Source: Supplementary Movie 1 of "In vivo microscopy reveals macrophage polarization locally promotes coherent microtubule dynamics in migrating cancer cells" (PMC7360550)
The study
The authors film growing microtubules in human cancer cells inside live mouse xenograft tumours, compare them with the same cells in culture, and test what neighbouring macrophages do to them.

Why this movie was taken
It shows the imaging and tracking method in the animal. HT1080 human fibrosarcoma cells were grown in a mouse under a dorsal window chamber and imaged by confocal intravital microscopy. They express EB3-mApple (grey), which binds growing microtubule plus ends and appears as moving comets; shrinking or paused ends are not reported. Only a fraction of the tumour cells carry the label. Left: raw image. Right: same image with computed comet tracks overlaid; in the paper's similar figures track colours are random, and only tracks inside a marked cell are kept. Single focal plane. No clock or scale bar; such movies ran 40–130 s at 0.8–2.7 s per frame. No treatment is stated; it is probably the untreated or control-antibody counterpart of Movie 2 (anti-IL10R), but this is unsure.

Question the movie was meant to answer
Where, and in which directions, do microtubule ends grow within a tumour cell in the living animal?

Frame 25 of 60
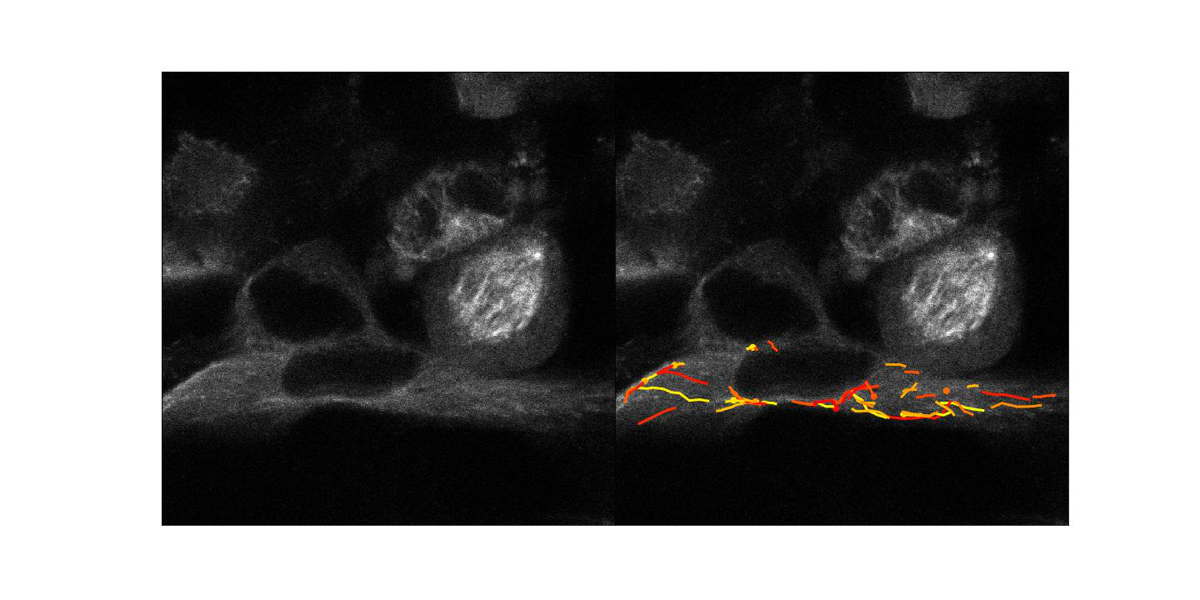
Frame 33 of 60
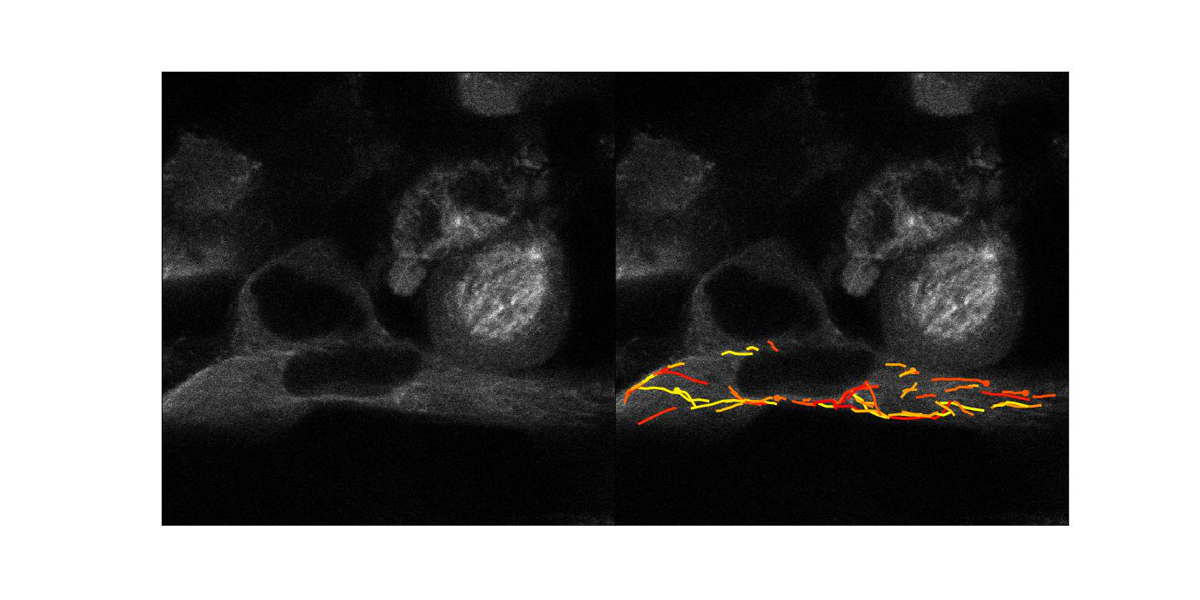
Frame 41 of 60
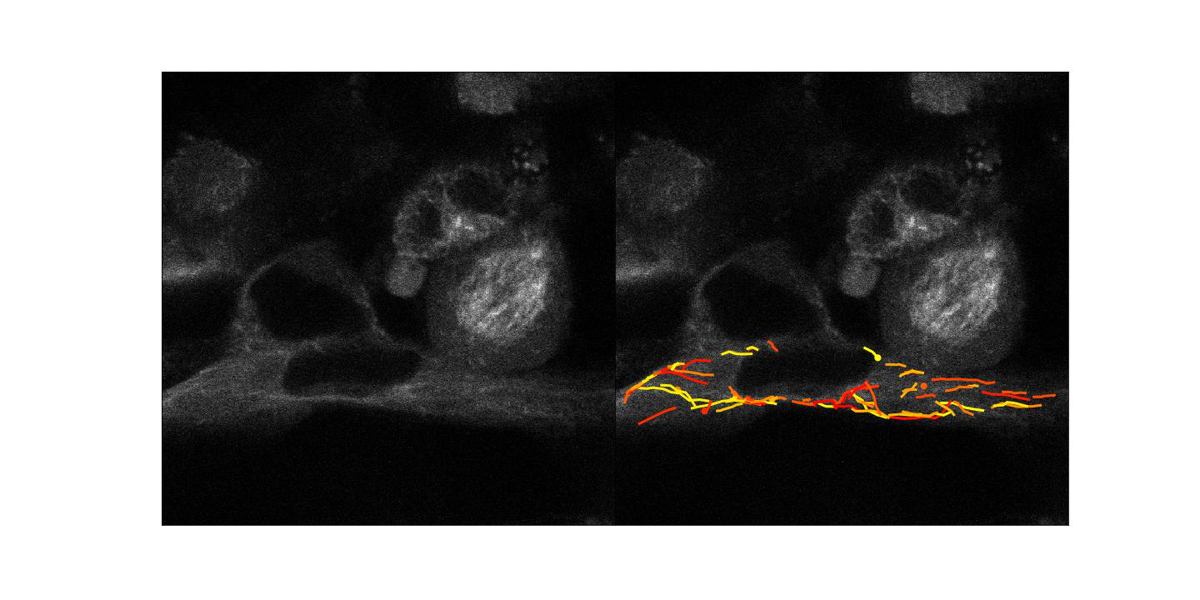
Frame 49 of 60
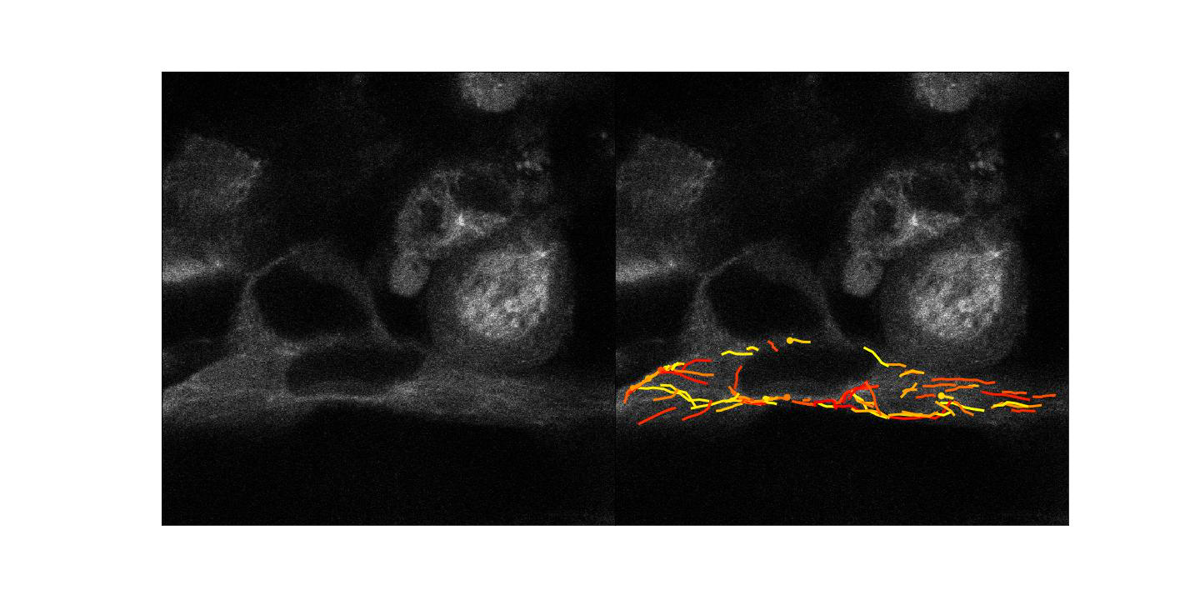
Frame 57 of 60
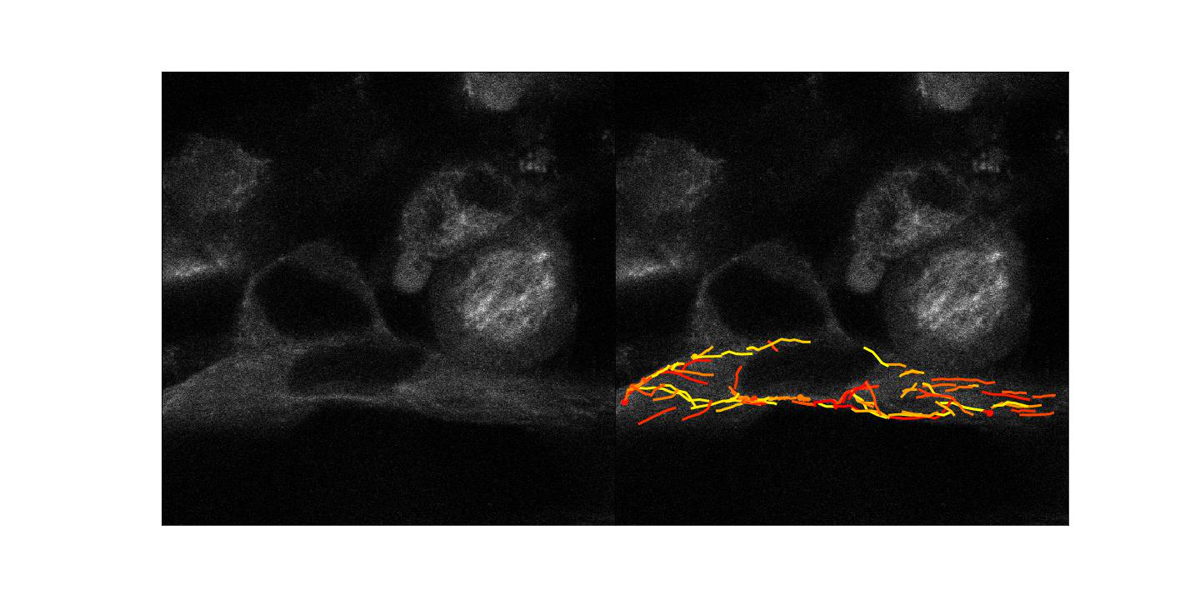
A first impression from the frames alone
Bleb-like lobe forms in a few frames, fills with diffuse EB3, then persists without retracting. Seen: a small bump at about 24-25 becomes a rounded lobe by 29-31. It keeps nearly the same size and a constricted neck to frame 60. Its EB3 is smooth, with no resolved comets, while the parent cytoplasm looks textured. Established: blebs are pressure-driven protrusions that cytosol enters before the cortex is rebuilt, and they usually retract. Inference: soluble EB3 entered, but growing microtubules either did not cross the neck or were not in the plane. The lack of retraction may mean a stabilised bleb, an early phase of a longer cycle, or a lobe being pinched off. The background does not mention it.

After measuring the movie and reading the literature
A tumour-cell bleb inflates, then slowly shrinks
In one cell of a live mouse tumour, a round blister about 4 micrometres long swelled out, filled with evenly spread EB3, and was already slowly shrinking when the film ended, as ordinary membrane blebs do.

One rounded tumour cell, lying above the tracked cell and against a mitotic cell, grows one smooth lobe from its lower-left rim. The event is real: its signal climbs from 0.22 to 1.75 of mitotic cytoplasm, half-way at frame 27, while an empty patch beside it stays at zero. The tracked nucleus, parent pocket and mitotic outline barely change as the outline doubles, although the nucleus above grows about 6%, so some movement in depth is possible. A blurred precursor from about frame 15 shows that the lobe began partly out of plane.

The first reader's claim that it persists without retracting is not right. The outline peaks at frame 39 and loses 19% by frame 59 or 24% by frame 60, depending on threshold. A radius that leaves out the neck falls 12%, mostly after frame 51, and the edge does not blur. The paper's Supplementary Fig. 1A shows this field with a 10 um bar, making the lobe about 3.4 by 4 um. With the stated movie lengths, inflation took roughly 10-29 s. Growth in tens of seconds followed by retraction is the usual course of a bleb.

A bright EB3 band at the old cell edge stays at the base while the lobe inflates beyond it, and fades from about frame 53. That membrane detached there and cytosol flowed past is an inference; no actin or membrane marker was imaged. ER entering DLD1 blebs through gaps in remnant cortex is a similar known picture.

The lobe is smoother than its parent cytoplasm and about as smooth as mitotic cytoplasm. Whether growing microtubules were kept out is not shown. Moving texture is lowest in the lobe, but its interval overlaps other regions, 3 of 20 comparison windows are as low, and one injected average comet would be borderline. Several comets, or one bright one, are unlikely.

Why the cell blebs is untested. Debris beside it keeps early apoptosis open; a centrosome-like focus late in the movie argues against advanced death. Movie 2 has no comparable cell. The text does not mention the bleb, and none of the figures viewed shows it. Among papers opened, the nearest finds 0-5% spontaneous blebbing in cultured HT1080 cells, and tubulin is known in blebs. What is left is one ordinary bleb, seen with EB3 in a living tumour; the band at its base is the only mildly fresh detail.

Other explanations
For what the lobe is:
1. Pre-existing lobe or separate cell moving into focus (about 8%). For: blurred precursor; nucleus above +6%. Against: outline doubles from frame 25 to 39 while the tracked nucleus and parent pocket change by less than 3%; mitotic outline stays within about 1%. The z-stack that would settle it does not exist.
2. Stabilised bleb or lobe being pinched off (about 5%). For: narrow neck, 22 px at the end against 24-26 before; the shrinkage is mostly late. Against: the lobe shrinks while attached and the neck stays over half its width.
3. Other (about 2%).
For why the cell blebs, a separate question:
4. Early apoptosis (about 15%). For: bright debris beside the cell and dark compartments. Against: a centrosome-like focus with radiating filaments to the last frames viewed (frame 50). No death marker.
5. Post-mitotic, confined or contractile cell, or imaging light or chamber: untestable.
For the smooth EB3:
6. Microtubules barred at the neck: not shown. The comet test came out inconclusive.

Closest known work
Nearest: PMC10778383 (passages read): HT1080 cells in culture, 0-5% spontaneously blebbing, about 30% after CK-666. Same line and protrusion; differs in culture, and vimentin rather than EB3.
PMC9337749 (passages read): review; growth in tens of seconds, cortex reforms, then retraction or a stable bleb. Same course; no EB3.
PMC7817837 (passages read): DLD1 blebs; ER flows in through gaps in the remnant cortex. Similar barrier at the base; other markers.
PMC3179504 (passages read): GFP-tubulin inside substance-P blebs (<5 um, <3 min) in U373MG. Nearest for microtubule protein in blebs; tubulin, not EB3.
PMC2064669 and PMC2242777 could not be opened.
LEFT AS NEW: EB3 images of one such bleb in a living tumour, with an EB3 band left at its base. No retrieved title or abstract reports this, but the search is of openly licensed papers only.

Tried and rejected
Sideways drift, focus and saturation as the whole cause. Threshold or focus as the cause of late shrinkage: two thresholds and a neck-free radius agree, edge not blurred. 'No comets' as a firm result: rejected by the injection test. Frame time from comet steps: linking too broad, not used. Area curve before frame 13 contaminated by haze and the mitotic cell, not used. Fixed regions on 4 other dim bodies: none gives a clean full cycle; one is later overrun by the lobe and one is confounded by cell drift, so no claim of several blebs is kept.

